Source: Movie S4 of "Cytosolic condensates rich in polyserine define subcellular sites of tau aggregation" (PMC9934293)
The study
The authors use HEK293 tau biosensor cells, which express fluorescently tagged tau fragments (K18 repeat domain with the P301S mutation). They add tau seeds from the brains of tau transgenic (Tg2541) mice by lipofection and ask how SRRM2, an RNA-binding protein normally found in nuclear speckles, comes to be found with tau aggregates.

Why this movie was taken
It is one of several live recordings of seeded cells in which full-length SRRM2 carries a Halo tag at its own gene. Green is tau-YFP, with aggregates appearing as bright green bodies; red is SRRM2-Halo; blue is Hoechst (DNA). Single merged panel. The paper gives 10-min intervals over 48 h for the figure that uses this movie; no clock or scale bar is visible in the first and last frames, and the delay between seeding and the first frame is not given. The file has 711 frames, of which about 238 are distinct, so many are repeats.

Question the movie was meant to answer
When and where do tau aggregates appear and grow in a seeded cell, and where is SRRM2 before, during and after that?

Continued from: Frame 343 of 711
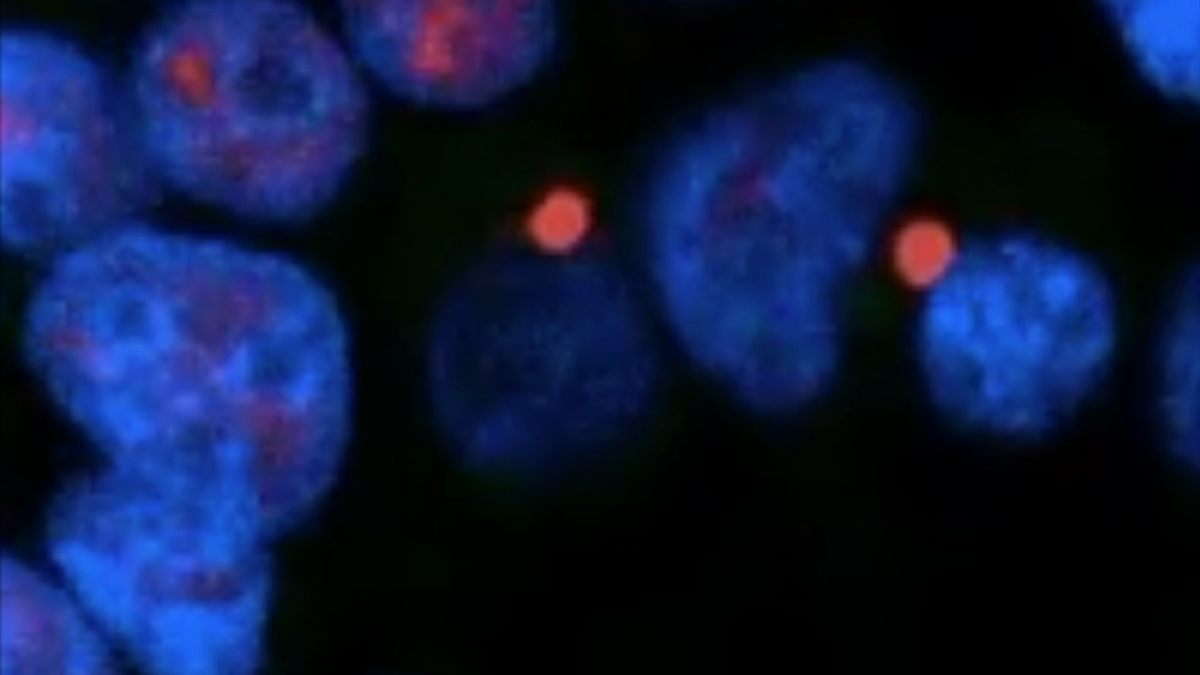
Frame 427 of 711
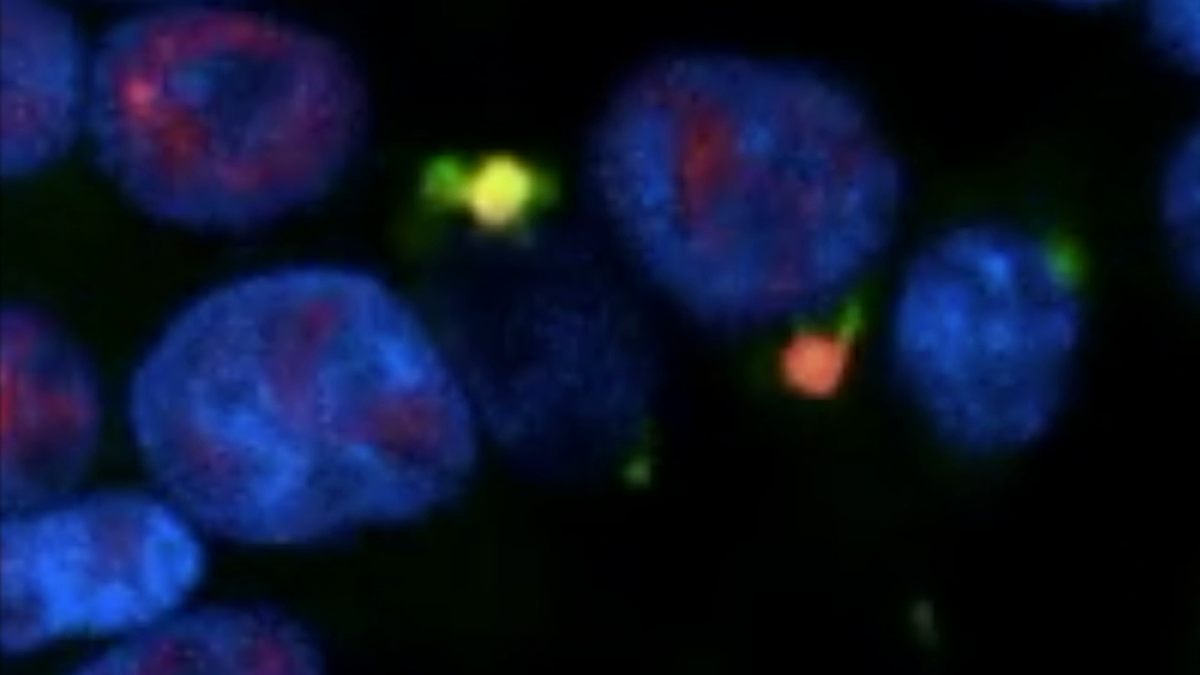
Seeded tau has entered visible aggregation, and its brightest inclusion forms on an SRRM2 body that already existed. At about 20 h (10-min images assumed), nearly 7 h after the division, tau-YFP becomes detectable on the body beside the dim nucleus, in a short tail and in the core almost together. The core's tau signal climbs steeply within the next hour, and over the rest of this nearly 5-h interval tau grows into flanking lobes until both proteins overlap strongly. This strengthens the case for co-aggregation. The body may concentrate tau or have held seeds too small to see, so SRRM2's earlier appearance does not prove that it nucleates tau.

The second body follows more than 2 h later. Its core gains a weak tau signal from about 22.5 h, and a thin tau strand becomes clear beside it soon after, but it stays mostly SRRM2. It now follows the formerly bean-shaped nucleus away from the round one, supporting my original daughter assignment. That nucleus rounds out and rebuilds a clear speckle, so a cytoplasmic body does not prevent speckle assembly.

Smaller tau foci appear beside the round nucleus, at the dim nucleus's opposite side and in the cytoplasm farther out, all without detectable SRRM2; a visible SRRM2 body is therefore not required. Neighbours keep nuclear speckles.

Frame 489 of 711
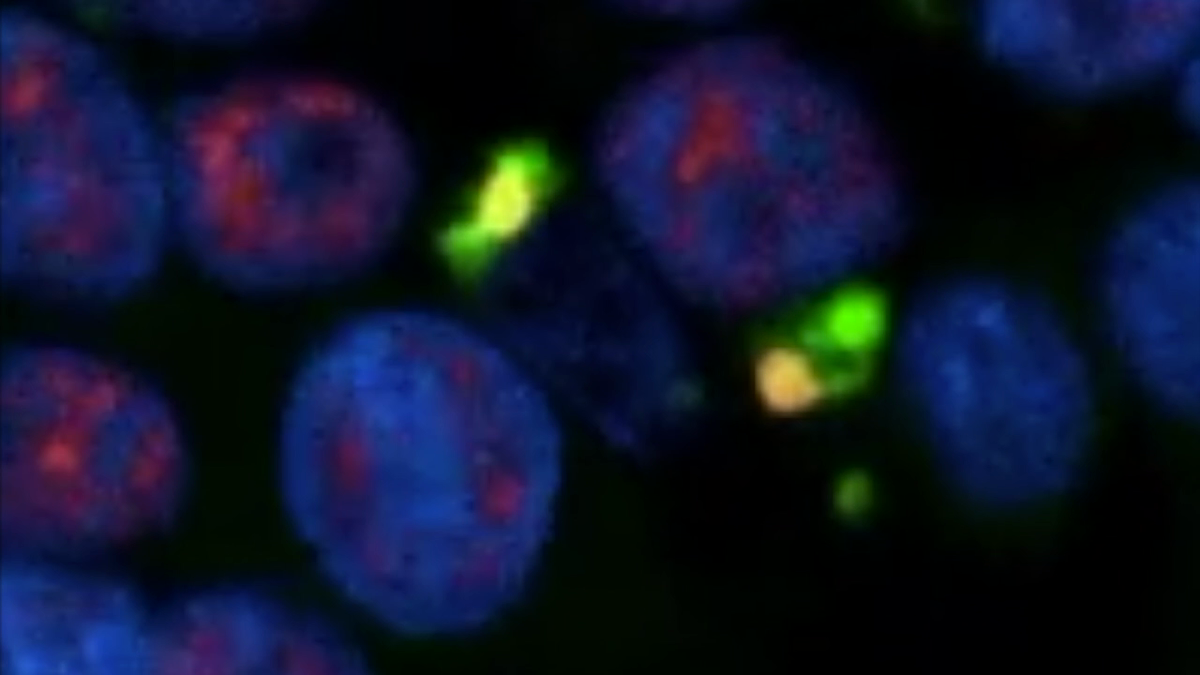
Tau is now building up on the second SRRM2 body too. Over roughly 3.5 h (10-min images assumed), the thin tau strand grows into a branched mass, and tau-YFP within the SRRM2 core roughly triples, to a little over half the level in the branches. Repeating the order of SRRM2 first and tau later supports recruitment to an existing body, although tau or seeds below detection could have been there already.

Growth is partly by gathering. The SRRM2-free tau focus first seen at the round nucleus's far side passes along and over that nucleus's edge, emerges between the round and formerly bean-shaped nuclei about 1 h into this interval, and reaches the branched mass within about another hour. It brightens on the way. Since it crosses the outline of the round nucleus but ends on the other cell's inclusion, it probably lay in a process of that cell above or below the round nucleus; dynein may have carried it. A smaller focus farther out also draws nearer by the end.

At the dim nucleus, tau lobes brighten at both ends of the SRRM2-containing core, while the small opposite focus fades or leaves the section. The formerly bean-shaped nucleus keeps its speckle, so tau accumulation alongside has not visibly emptied it of SRRM2.

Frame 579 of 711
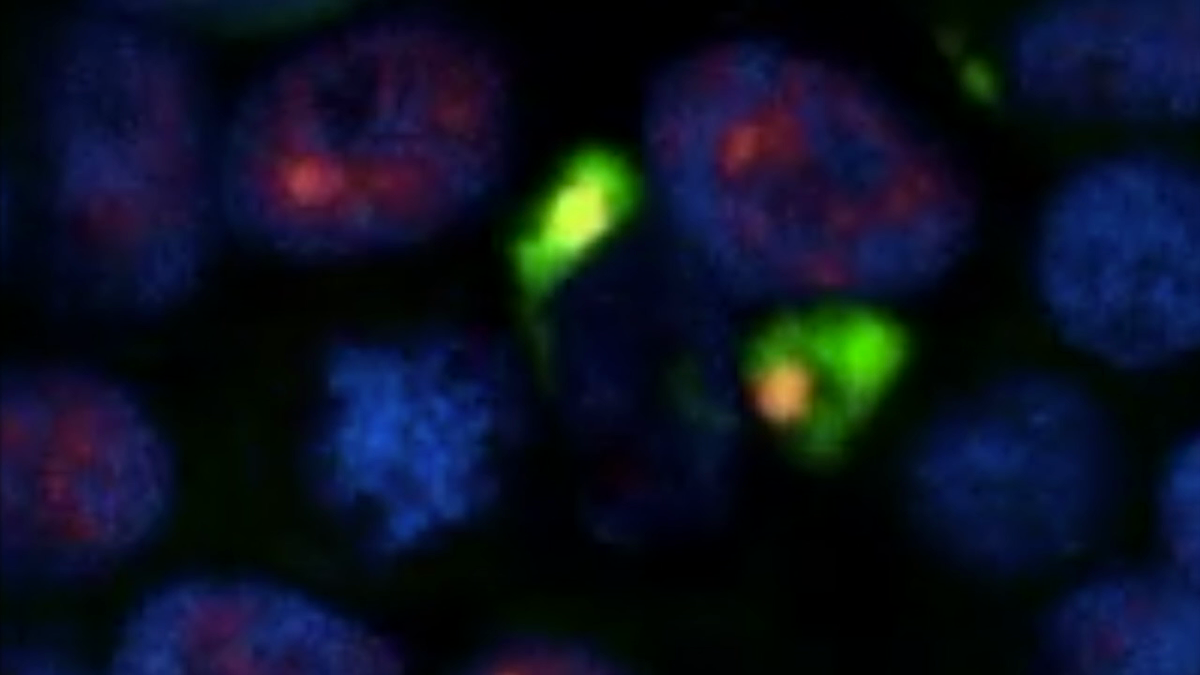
Tau is growing mainly around the second SRRM2 body, not through it. Over about 5 h (10-min images assumed), a small tau focus first joins the branched mass, within about an hour. The branches then thicken, and near the end they broaden into a continuous inclusion around much of the core. SRRM2 does not spread with this tau: its core stays compact and almost constant in size, while the tau signal within it stops rising and falls by about a third near the end. Tau could be excluded from the core as the coat matures, or a shift in depth could reduce the overlap. The first body still overlaps strongly, and its tau extends a tail along the dim nucleus. In the last 40 min the two cores come about a fifth closer together.

The formerly bean-shaped nucleus presses against the inclusion yet keeps SRRM2 patches, so a large cytoplasmic aggregate has not visibly emptied its speckles. A thin tau strand without detectable SRRM2 also lies beside another cell's nucleus, a reminder that tau aggregates elsewhere too.

A neighbour without visible tau loses distinct speckles early, then condenses its chromosomes abruptly at the end, probably in prometaphase. It offers a useful comparison: no cytoplasmic SRRM2 body is visible yet, but the earlier one took about 40 min to appear.

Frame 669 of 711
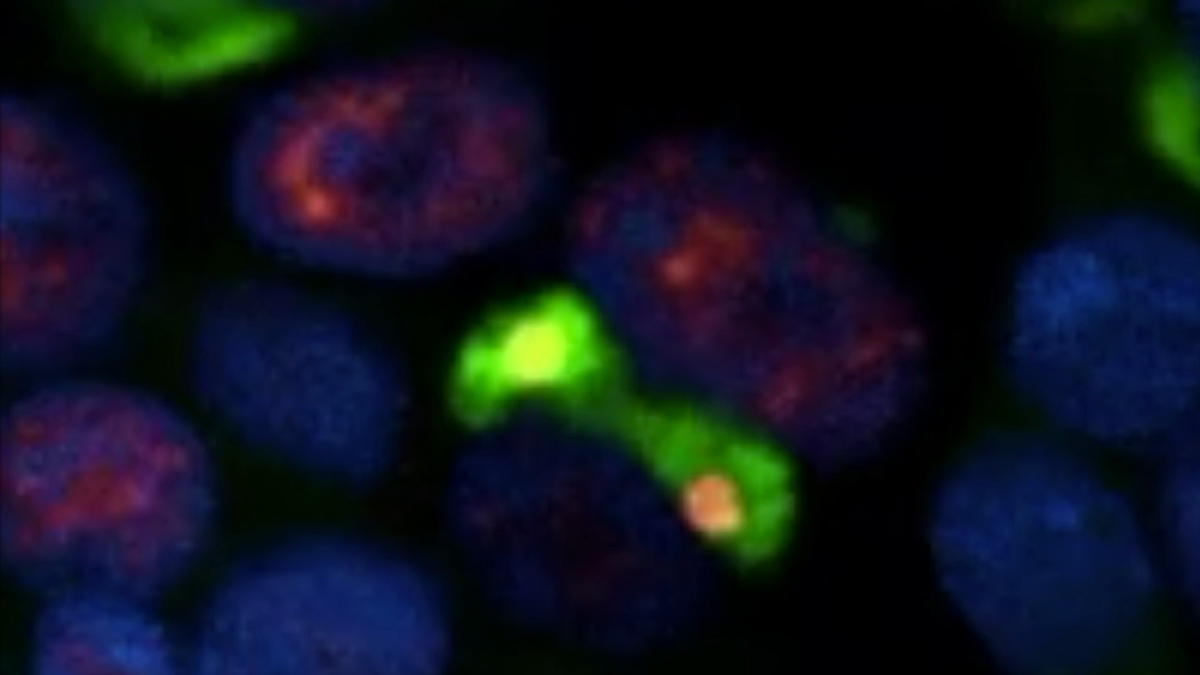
Tau is bridging the two inclusions inherited from the division, while their SRRM2 cores stay apart. Over about 5 h (10-min images assumed), a faint tau strand along the dim nucleus thickens at once, links both sides within about 40-80 min, is thickest near 3 h and ends as a dumbbell. In the first 1.7 h the cores come about a fifth closer, so the inclusions are drawn together as the bridge forms; fibril growth between them may add to it. The second core stays a compact, SRRM2-dominated ball, with less tau than in the coat around it. A continuous bridge questions my assignment of one inclusion to each daughter: they may share cytoplasm after failed cytokinesis, or overlap across a cell border. Elsewhere, bright tau inclusions without detectable SRRM2 move into view, so tau in this culture also aggregates away from SRRM2 bodies.

The mitotic neighbour aligns its chromosomes, scatters them irregularly and re-forms a nucleus about 3 h after condensing. From then on, small tau-free SRRM2 spots come and go beside it for little more than an hour, as expected for normal mitotic granules, and none grows into a lasting body like those of the first cell; some may have left focus. Nuclear SRRM2 in it is still barely detectable at the end.

The formerly bean-shaped nucleus keeps its speckles, and the dim one shows only traces of SRRM2.

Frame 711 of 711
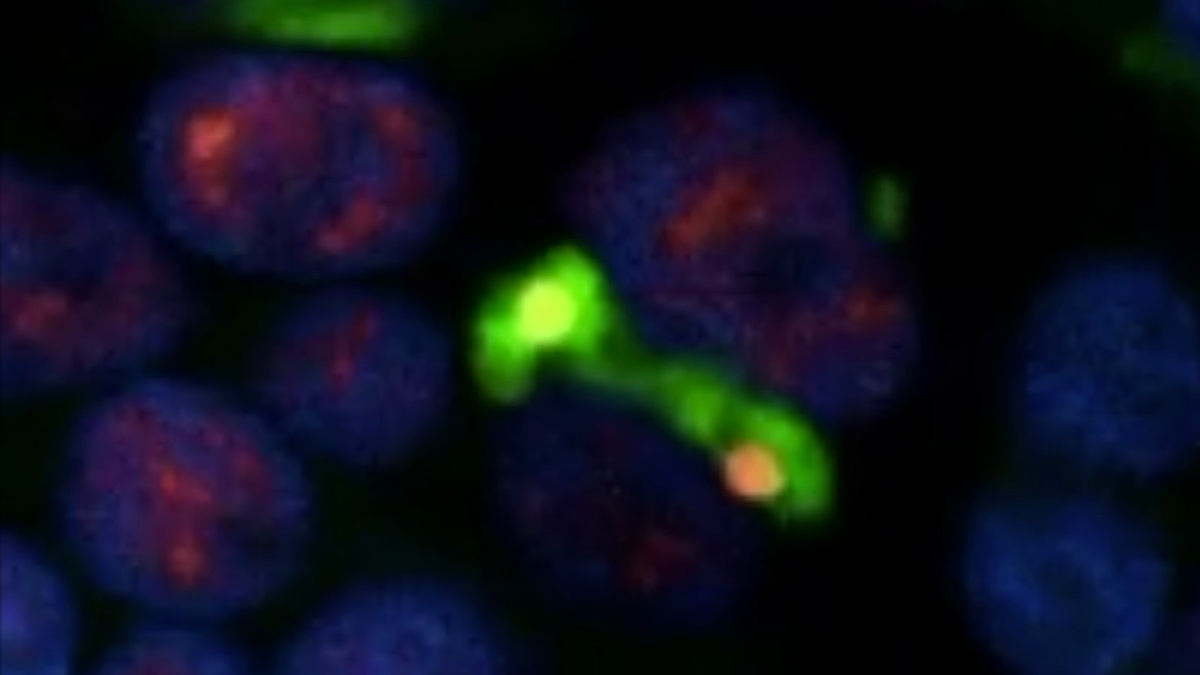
The tau assembly has reached a slow, stable phase, with the two SRRM2 cores held apart in one connected dumbbell. Over about 2.3 h (10-min images assumed), the cores move about 15% farther apart, yet the bridge neither breaks nor clearly narrows, and the total tau area stays nearly the same. That suggests a cohesive aggregate, and gives no sign that the two ends are now being drawn together. One core stays tau-rich. The other remains a compact, SRRM2-dominated ball against its tau coat, so the two proteins do not simply blend with time.

Nuclear speckles persist beside it: the formerly bean-shaped nucleus keeps its patches, and the dim one shows a small, weak patch at best. The small nucleus nearby is the one re-formed by the mitotic neighbour. It steadily gains an SRRM2 patch, beginning about 2.5 h after it re-formed, and no SRRM2 body remains in view beside it. Its SRRM2 thus appears to return to the nucleus after division, as is usual, although a focal change could contribute.

In the first lineage, by contrast, cytoplasmic SRRM2 bodies appeared at mitosis, outlasted it, and gathered visible tau hours later. Undetected seeds could still have come first. Tau without visible SRRM2, including a focus beside the bean-shaped nucleus's far side, shows that this is not the only route.

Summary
SRRM2 normally sits in nuclear speckles, condensates of splicing factors and RNA, while the seeded tau fragment stays dispersed until templated into aggregates. Times assume 10 min per distinct image. For about 20 h no tau-YFP inclusion was visible. In the first 11 h the large cell's nucleus spun one way, then the other, then back, carrying its SRRM2 patches with it. From about 11 to 13 h this cell went through an irregular mitosis; its speckles dispersed and SRRM2 reappeared as compact cytoplasmic bodies. After the chromosomes split at about 13.3 h, two bodies persisted beside the new nuclei, grew, then held their size. Tau became visible on one at about 20 h, in its core and a tail together. It appeared weakly on the second from about 22.5 h and built up there by 27 h, mainly as a surrounding coat and partly by gathering of separate foci. Tau also formed foci without detectable SRRM2. By about 33.5 h a tau bridge joined both inclusions, and it persisted to the end at about 39.5 h. One daughter rebuilt clear speckles, while the dim nucleus showed only traces.

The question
The movie answers partly. In this lineage, SRRM2 was in nuclear speckles before mitosis (frames 1-195), entered cytoplasmic bodies during it (by 229) and stayed there after division (291-343). Tau then became visible on these bodies (from about 360 and 405), grew around them (489-579) and connected (from about 591), while SRRM2 remained as compact cores. Speckles persisted in neighbouring nuclei and returned in one daughter. A tau-free neighbour that divided late showed only brief SRRM2 spots, and its nucleus then regained SRRM2. The order of visible signals is clear, but cause is not: seeds or small tau assemblies could have come first. It is essentially one lineage, without an unseeded control, and tau inclusions lacking SRRM2 show other routes exist.

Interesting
1. SRRM2 bodies outlasted mitosis. The authors identify them as mitotic interchromatin granules, and their time of appearance fits. In other human cells, mitotic errors that hold the abscission checkpoint turn such granules into larger, persistent bodies [PMC8437436]; the disordered chromosomes and possible shared cytoplasm here make that likely enough to test. Stain for checkpoint proteins such as phospho-Aurora B, compare unseeded divisions, and raise CLK1, which partly dissolves these bodies, to ask whether tau then has fewer sites. Hoechst phototoxicity is worth checking, since both divisions look disordered.

2. The two bodies met tau differently: one overlapped strongly, while the other kept a compact SRRM2-rich core, constant in size, inside a tau coat. They may differ in material state or in tau entry. I am fairly confident of the difference, less so of its cause, since depth could contribute. Use FRAP and three-dimensional super-resolution imaging with an amyloid dye.

3. The bean-shaped nucleus regained speckles beside a body that did not shrink, but the dim nucleus barely did. SRRM2 trapping may vary between daughters, though the dim nucleus may be out of focus, the Hoechst signal fades about threefold and so makes nuclear SRRM2 easier to see later, and the tau bridge leaves cell identity uncertain. Confidence is low. Image full volumes with membrane and import reporters, then measure splicing.

